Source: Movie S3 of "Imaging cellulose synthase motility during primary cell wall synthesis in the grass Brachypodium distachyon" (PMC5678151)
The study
The authors tag cellulose synthase (CESA) subunits with GFP in the grass Brachypodium distachyon, film them in living seedlings with and without inhibitors, and compare them with the same kind of protein in Arabidopsis thaliana.

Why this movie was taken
It is the untreated Arabidopsis comparison. It shows the hypocotyl of a living, dark-grown seedling, 4 to 5 days old, expressing GFP-AtCESA6. The single greyscale channel is GFP fluorescence, which reports the tagged subunit of the enzyme complex that makes cellulose at the plasma membrane. A TIRF microscope (60x objective) was used at a sub-critical angle, so a thin layer near the cell surface is favoured and deeper light is reduced. One panel, no printed clock or scale bar. Timing is unsure: the supplement says 500 frames at 0.13 s intervals, but this file has 80 frames, which matches a figure sequence of 80 frames over 4 min (about 3 s apart).

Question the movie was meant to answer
How is the tagged CESA distributed in these cells, and does its position change over time, and if so how?

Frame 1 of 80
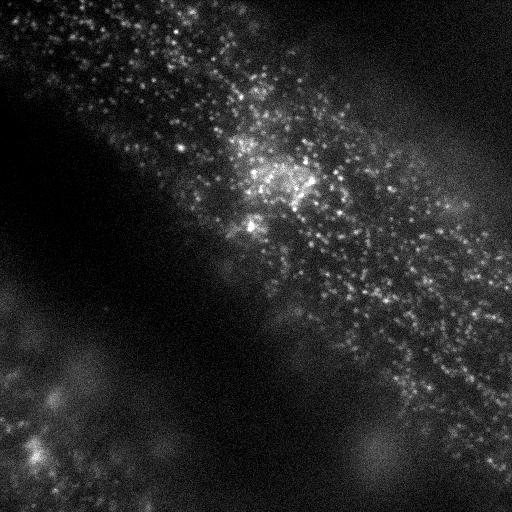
An epidermal cell of a dark-grown Arabidopsis hypocotyl, an organ that lengthens rapidly in darkness, has GFP-AtCESA6 spread across its outer face as hundreds of separate puncta, while a neighbouring cell only partly enters the thin illuminated layer. From other work, CESA6 joins CESA1 and CESA3 in primary-wall complexes that are assembled in the Golgi, delivered by vesicles and inserted into the plasma membrane. There each complex spins UDP-glucose into glucan chains that crystallise into a microfibril. Because the microfibril is anchored in the wall, polymerisation is thought to push the complex forward through the membrane, typically at a few hundred nanometres per minute, with cortical microtubules guiding its path.

In this cell, many small puncta of similar brightness are probably membrane complexes, and some line up in short rows, as expected if several share a track. The larger, brighter bodies and the hazy patch near the middle of the cell more likely hold CESA inside the cell, in Golgi or other cortical compartments, since sub-critical illumination reaches somewhat below the membrane. A single frame cannot show which puncta are synthesising cellulose. The test is whether they advance steadily along straight paths, as active synthases should, or jump and drift like organelles carried by streaming cytoplasm.

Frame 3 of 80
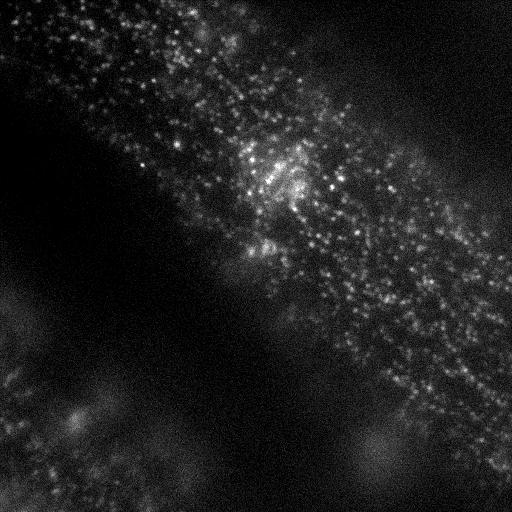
GFP-AtCESA6 is now separating into two populations by speed. The larger bodies are travelling within the cytoplasm: the one near the lower margin of the main cell shifts along the cell over two successive frames and breaks into unequal lobes, while one in the neighbouring cell drifts steadily and a brighter one beside it leaves the illuminated layer. Such displacement in probably about 6 s fits Golgi or other CESA-containing compartments carried by actomyosin-driven streaming, and supports the earlier reading that they are intracellular. The hazy central patch also rearranges, with its diffuse signal resolving into short streaks, as expected if organelles are moving beneath the membrane there.

Many small puncta hold their places meanwhile, including a short row just beside the patch and a line further along the cell. This does not mean they are inactive: at rates known from other work, a synthase would advance only tens of nanometres in this time, too little to see here.

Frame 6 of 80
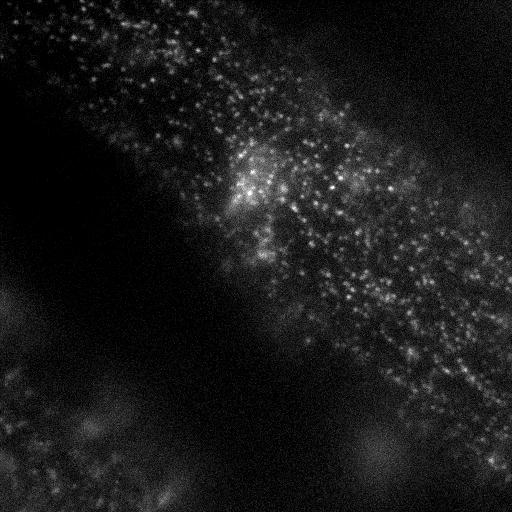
The cell is moving CESA-containing cytoplasm beneath a largely stationary set of membrane puncta, which strengthens the two-layer reading. Over about 9 s, if frames are 3 s apart, the hazy central patch rounds up, separates into a broad part and a smaller lobe, then concentrates toward the lower flank of the cell. The short row beside it, a bright pair and several puncta overlying the patch keep their positions, while separate puncta become easier to see where the haze has thinned. The haze is probably a cluster of Golgi or other CESA compartments in streaming cytoplasm.

The lobed body at the lower margin gathers into one mass, then stretches into a chain toward the patch, as a deformable group of organelles in a cytoplasmic strand might. Brightness alone is therefore a poor guide to location, because some of the brightest puncta stay fixed. No synthase advance can be resolved yet, and nothing here demonstrates delivery to the membrane.

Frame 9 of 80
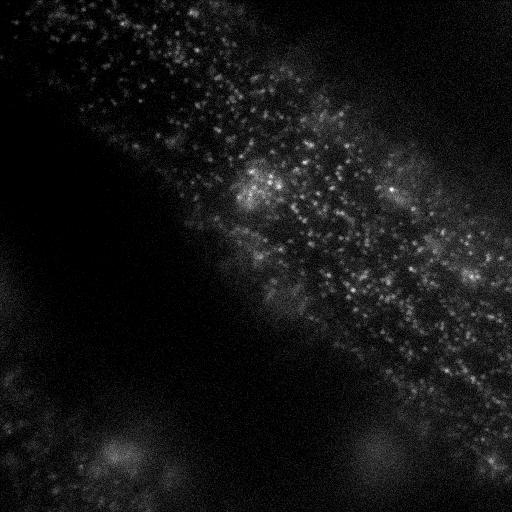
The cell keeps carrying CESA compartments along its long axis beneath membrane puncta that hardly move by comparison. Along the flank facing away from the neighbouring cell, hazy bodies pass in the same general direction, and by the end another elongated one lies under a bright punctum that has held its position throughout. This supports two separate layers: the compartment probably rides a cytoplasmic strand, while the punctum is tethered at or near the membrane. In the neighbouring cell, a diffuse body also advances steadily.

The central patch behaves differently. It contracts into a compact, rounded cluster and then hardly travels, so at least part of it is probably stalled or held at the cortex; the earlier move toward the lower flank was not sustained. The chain beside it bends and loosens along that flank.

The short rows keep their arrangement over these roughly 9 s, but their puncta are not quite still. Pooled over many puncta, displacement along the rows already exceeds displacement across them, a first hint of slow movement on tracks. For any one punctum it is only about a seventh of its own width, and brief brightening is not evidence of insertion.

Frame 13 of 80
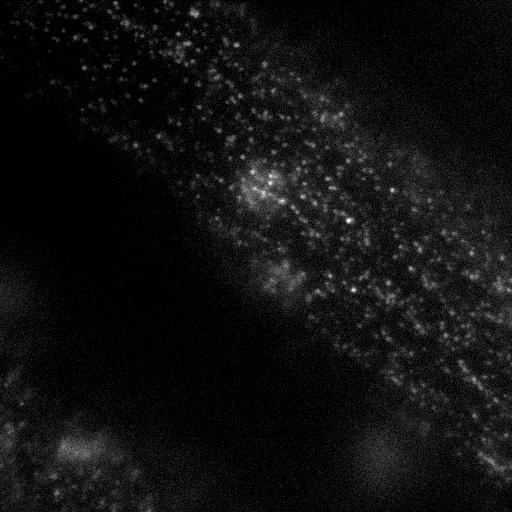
The cell's streaming now uncovers a membrane punctum. Along the flank facing away from the neighbouring cell, the hazy compartment leaves while the bright punctum above it stays put, strong support for two layers. A compact body further along this flank moves quickly for one step and then slows, consistent with the stop-and-go motility known for Golgi on actin. In the neighbouring cell, the body that had been advancing turns round within one or two views and travels back the other way, so this is active bidirectional transport and not drift of the whole seedling.

On the near flank, the chain and adjoining haze gather into a rounded cluster that then barely moves, while the central patch remains stalled.

The row beside that patch now reads as a longer line of puncta, oblique to nearly lengthwise in the cell, probably synthases sharing a microtubule track; outer epidermal faces are known to have varied microtubule orientations. Another punctum brightens sharply in the last view, which by itself does not show delivery. Averaged over many puncta, a slow creep along the rows is measurable, about a fifth of a punctum's width in these roughly 12 s and toward both ends of the cell, which neither drift nor streaming would produce.

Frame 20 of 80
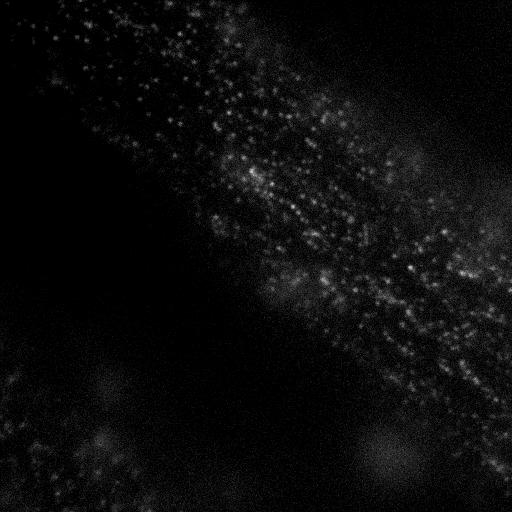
The cell breaks up its central cluster of CESA compartments, so the stall I described was only a pause. The cluster first stretches toward the near flank, then sheds a lobe on that side, leaving a smaller, elongated remnant. That sequence fits actomyosin pulling some organelles away while others stay held at the cortex. The cluster on the near flank barely travels, but sorts into diffuse haze and a brighter granular group. In the neighbouring cell, the large body splits and is soon lost from view.

The oblique row beside the central cluster survives this remodelling as a line, and other rows nearly lengthwise in the cell persist too. One very bright punctum dims abruptly while a fainter one remains at its place, perhaps because an overlying compartment left; this does not show insertion.

The membrane puncta themselves now clearly advance. Tracked over these roughly 21 s they move about a third of their own width, nearly all along one shared axis, and similar numbers head toward each end of the cell. Steady, two-way motion on common lines is how active synthases behave in other work, where they run both ways along microtubules (PMC10656550); microtubules are not labelled here.

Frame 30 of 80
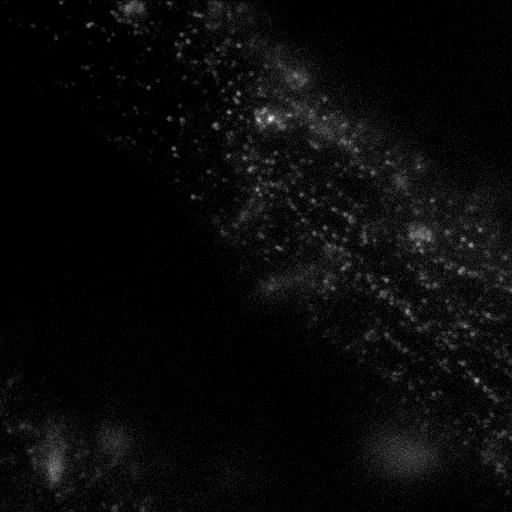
The cell replaces its central CESA cluster with fresh traffic along the flank facing away from the neighbouring cell. The cluster's remnant fades within about 15 s, probably dispersing or sinking below the illuminated layer. Meanwhile two granular bodies enter near that flank from one end and run along the cell one behind the other. The leader is faster and probably is the bright body far along the flank at the end; the follower keeps an even pace and becomes the bright multi-lobed group behind it. If frames are 3 s apart and the puncta are diffraction-limited, they run at roughly 1–2 µm/s, in the range of actomyosin-driven transport. A lengthwise streak forms briefly on the same flank, as expected of organelles strung along an actin strand. The near-flank cluster thins into elongated haze.

Puncta remain where the central haze clears, so they were not simply part of it. The oblique row keeps its line but is now fainter; focus or bleaching could explain this, so it is not evidence of internalisation.

Over these roughly 30 s the membrane puncta creep about 0.4 of their own width, several hundred times slower than the compartments, along one axis and in both directions in similar numbers. That separates synthase movement from streaming and from sample drift.

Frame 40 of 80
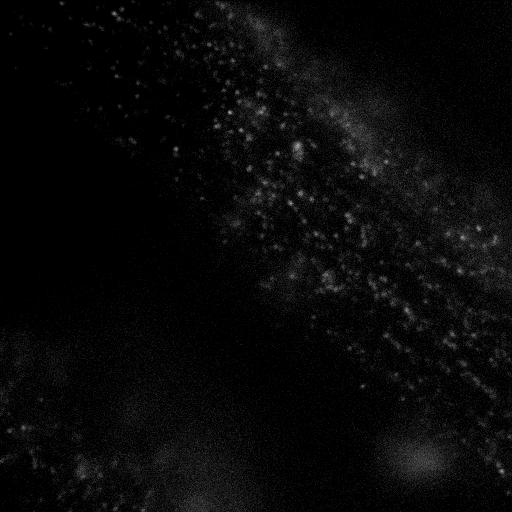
The cell's streaming comes in pulses: it drives one group of CESA compartments along the flank away from the neighbouring cell, nearly clears that flank, then brings in new material. The bright multi-lobed group advances and breaks up within about 15 s. The compartment further along, which had raced there, now creeps for two views and spreads into haze, a clear stop after a run. A brief lull follows, then one body appears there for a moment, and diffuse haze spreads along the flank. A compact bright body also moves in among the puncta, travelling lengthwise between successive views. It is larger than they are and far faster, so it is probably a Golgi body or small CESA compartment, not a newly inserted synthase.

The neighbouring cell loses its large bodies from the thin layer too, leaving small puncta visible.

Under this turnover, two short rods nearly hold their places, while most tracked puncta keep moving along their lines. They cover about 0.4 of their own width in these 30 s, roughly half toward each end of the cell, at the same slow rate as before. Such steadiness beneath changing traffic fits complexes pushed by their own polymerisation and guided by tracks, not carried by cytoplasm.

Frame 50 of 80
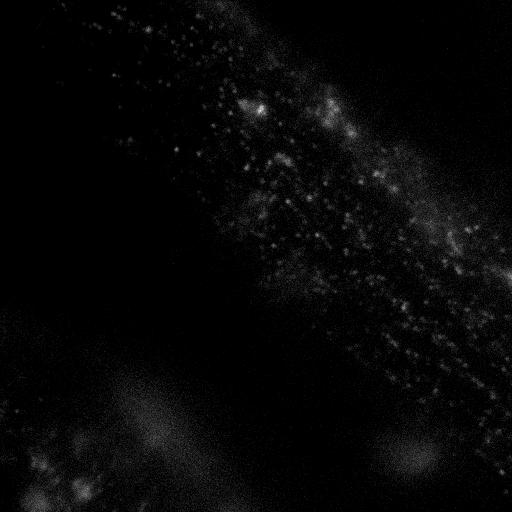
The cell resumes strong CESA traffic along the flank away from the neighbouring cell, repeating its pulsed pattern. A bright lengthwise streak, probably compartments strung along an actin strand, swells into a broad bright mass and is gone within about 6 s. The flank briefly clears, then a broad cluster fills it. Its leading material advances in the same direction as before, while a granular group behind it barely travels by the end, again like Golgi pausing at the cortex.

The compact body noted last time leaves quickly, which supports its being a compartment rather than a newly inserted synthase. Other large bodies now occupy the nearby cortex, and large bodies return to the neighbouring cell, so their earlier absence was temporary.

Several puncta on the busy flank can be picked out before, during and after the cluster passes, so streaming beneath does not sweep them along. Lengthwise rows persist, but the two short rods fade or break into separate spots, so they were not permanent structures. The tracked puncta keep their slow advance along the rows at an unchanged rate, about 0.4 of a punctum's width over the interval, in both directions. Some puncta are no longer found, which dimming alone could explain.

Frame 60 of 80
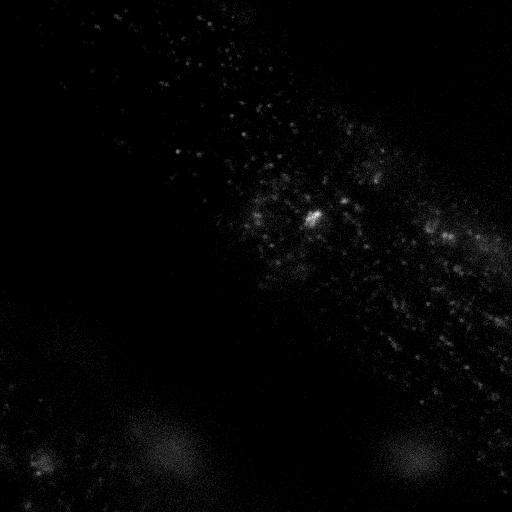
The cell sends another pulse of CESA compartments along the flank away from its neighbour, then largely clears the upstream part. The material condenses into a bright streak, spreads lengthwise and a broad cluster stands there again within about 15 s. By the end, little but granular remnants and haze further along remain, as expected if streaming strands repeatedly gather and release organelles. About 12 s before the end a compact bright body enters from the upstream side, runs rapidly along the cell and probably is the lobed body that then settles among the central puncta: a Golgi-like run followed by a pause near the cortex, much too fast for a synthase.

The neighbouring cell turns over its large bodies too. One bright mass moves opposite to the main flank's traffic; a few views later another moves with it, so streaming there is bidirectional.

The membrane puncta ignore both pulses. They go on creeping along their rows by about 0.4 of their own width in these 30 s, similar numbers each way, with little sideways motion. A shift of the whole sample would move them all the same way, so this is directed movement of the complexes. Fewer puncta are detectable overall, but bleaching or focus could explain that as well as internalisation.

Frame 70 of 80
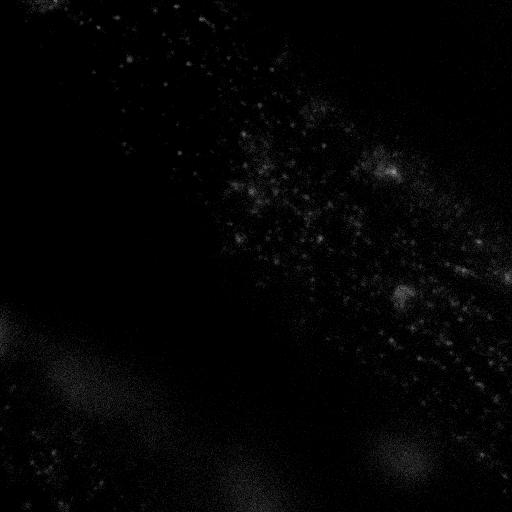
The cell releases a paused CESA compartment, giving the clearest case yet of stop-and-go transport. The compact body among the central puncta barely moves for about 20 s, then travels rapidly along the cell in roughly two steps, to lie among the lengthwise rows. It probably is the same body throughout; there it looks curved, almost ring-like, as CESA-labelled Golgi often do face-on in other work (PMC4906169). Puncta remain near its former site, so its departure does not carry them along.

On the flank away from the neighbour, another large cluster appears and disperses within seconds. The neighbouring cell likewise gathers a large bright mass briefly, then loses it, while diffuse material streams along its edge, probably deeper in the cytoplasm.

An isolated punctum shifts by nearly half its own width along the cell in these 30 s, a slow advance beside the compartment's sudden run. It is not alone: tracked puncta in the rows move about as far, some with it and a similar number against it. Opposite movement on parallel lines excludes sample drift as the explanation and fits wall-tethered synthases at work.

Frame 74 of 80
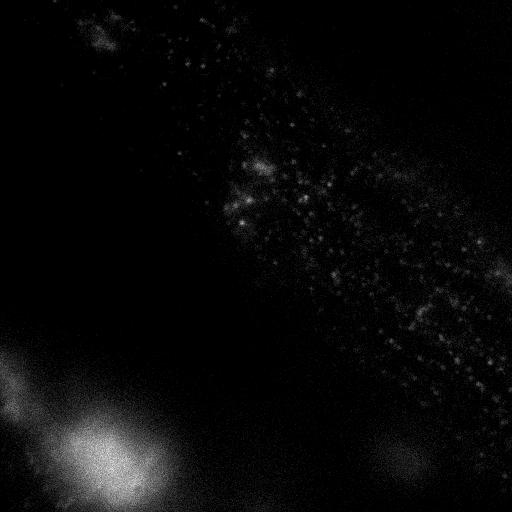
The neighbouring cell now sends its largest pulse of CESA-rich cytoplasm along its edge. Diffuse material gathers there, brightens into an elongated stream, and within about 6 s becomes a broad, intense mass further along. Its blur suggests many overlapping Golgi or other endomembrane compartments below the sharply imaged cortex, rather than new synthases in the membrane. The cell's small puncta are hidden in that glare, so their disappearance does not mean internalisation.

In the main cell, the cluster on the flank away from the neighbour advances quickly, slows over successive views, then disperses or sinks. The ring-like body among the lengthwise rows loses its compact form, spreads, and is followed by a thin oblique streak. That could be the same Golgi turned edge-on, but a replacement is equally possible.

An isolated punctum holds its place throughout and the lengthwise rows persist, again fitting wall-tethered complexes. Roughly 12 s is too short to test their synthesis-driven advance.

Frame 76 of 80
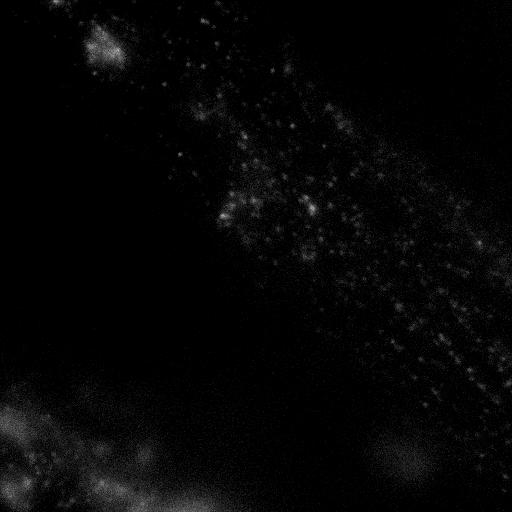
The neighbouring cell carries its large pulse of CESA-rich cytoplasm onward along the cell. Within about 6 s the broad mass advances, then mostly leaves the field, with a tail of separate bodies behind it. Small puncta can be seen again where the glare has cleared, so the pulse had at least partly masked them. Such rapid passage fits bulk streaming of Golgi and other endomembrane compartments, not a burst of membrane insertion.

In the main cell, the central compact body probably moves along the cell in two steps toward a pre-existing punctum, although crowding makes its identity uncertain. The granular group on the near flank rearranges almost in place, probably held at the cortex, and the oblique streak near the lengthwise rows disperses.

Isolated puncta keep their positions, and the lengthwise rows persist and stand out clearly. Aligned, tethered synthases would look like this, but microtubule guidance and directed advance remain untested over so short an interval.

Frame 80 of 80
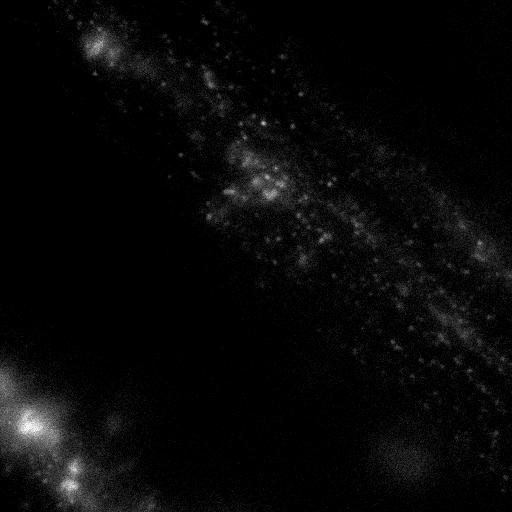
The main cell sends a strong new pulse of CESA compartments into its central cortex. A broad body at one end stretches into a lengthwise streak in probably about 6 s; one view later a bright chain lies across the centre, then a granular cluster. These steps are too coarse to follow single bodies, but they fit actomyosin-driven streaming followed by Golgi pausing at the cortex. Traffic on the flank away from the neighbour advances in the same direction, while the neighbouring cell regains an intense mass, so its last pulse was not a single event.

The isolated punctum is not swept along even as the streak passes right beside it, and the lengthwise rows remain detectable beneath new haze. Another punctum, bright in the last three views, nearly holds its place, but insertion is unproven.

Overall, the movie shows GFP-AtCESA6 in fast intracellular compartments and in slow membrane puncta. Tracked through the whole movie, about nine in ten measured puncta advance along one shared axis, split almost evenly between its two directions, and those followed nearly throughout travel about three times their own width. At 3 s per frame this is roughly 0.2 µm per minute, as expected of synthases. Averaging the frames turns the puncta into short parallel lines, the tracks they follow.

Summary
Epidermal cells of the dark-grown hypocotyl keep GFP-AtCESA6 in two pools with very different motion. Numerous small puncta, almost certainly plasma-membrane synthase complexes tethered by their microfibrils, creep steadily along parallel tracks in both directions. Larger bodies, probably Golgi and other endomembrane compartments, stream beneath them several hundred times faster at peak. From other work, the Golgi supplies complexes to the membrane, where polymerisation drives them along paths guided by cortical microtubules.

Taking 3 s per frame, the central cluster compacted by about 25 s, broke up around 1 min and was gone by about 1.5 min. Traffic along the flank away from the neighbour came in pulses, with a lull before 2 min and renewed traffic by about 2.5 min. A compact body paused for about 20 s, then moved rapidly before 3.5 min. The neighbouring cell sent large pulses after 3.5 min, and new compartments filled the main cell's centre at 4 min. Through all this the puncta kept nearly the same slow pace, although fewer were detectable as the signal dimmed.

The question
Answered for both pools. The distribution is clear: frames 1 and 9 show discrete puncta across the outer cell face, some in rows, plus larger hazy or granular bodies. The larger bodies travel mostly lengthwise, running and pausing (frames 9–13, 27–34, 56–70). The puncta move too. Of 415 tracked for at least 20 frames, about 93% advance along one axis, 44% one way and 50% the other, with sideways motion about six times smaller and almost no net drift. A typical punctum moves its own width in about 23 frames, and those followed nearly throughout travel about three widths. In kymographs, traces run straight and some of opposite direction cross.

If puncta are diffraction-limited and frames are 3 s apart, the speed is roughly 0.2 µm/min, near the 164 nm/min reported for *Brachypodium* and somewhat below the 250–300 nm/min for *Arabidopsis* (PMC5768717). The untreated *Brachypodium* mesocotyl moves almost as many image units per second, so 3 s is far more plausible than 0.13 s, which would imply about 4 µm/min. In that grass, puncta slow about fivefold with DCB, an inhibitor of cellulose synthesis, but only slightly with latrunculin. Synthesis, not streaming, is therefore the likely motor, although this *Arabidopsis* cell was not itself tested with inhibitors.

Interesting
1. Both directions are used almost equally, often on neighbouring or shared lines. Other work also finds bidirectional synthases along microtubules (PMC10656550), so a track seems to set the axis but not the direction. The two-way motion is certain here; what sets each complex's direction is not shown. Co-imaging microtubules with plus-end markers would test whether polarity matters.

2. CESA compartments arrive in pulses, mostly one way along the main cell's flank but in both directions in the neighbour, where one body reverses (frames 9–14). Organelles may gather and release along actin strands, making CESA supply uneven. The pulses are certain, their effect on delivery a guess. Imaging with Golgi and actin markers, with and without latrunculin B, while scoring insertions would test it; in other work a delivered particle pauses for about 80 s before moving steadily (PMC8745698).

3. The puncta's axis is much the same at the centre, upstream and downstream (within about 6°), and lies at a shallow angle to the cell's long axis, so rows that look oblique in one place and lengthwise in another mostly share one orientation. New microfibrils on this face would then lie near-lengthwise, not transverse. Confidence is moderate, since the cell's margins are blurred. Co-imaging tubulin and adding oryzalin would test what sets the angle.

4. Puncta fade while newly arriving compartments stay bright (frames 1, 40, 80). Out-of-focus glow fades as well, and the darkest signal is cut off in the display, so bleaching is likely and lost puncta need not be internalised. Some complexes are followed for nearly 4 min, so at least those stay in the membrane that long. Photobleaching recovery would measure turnover.

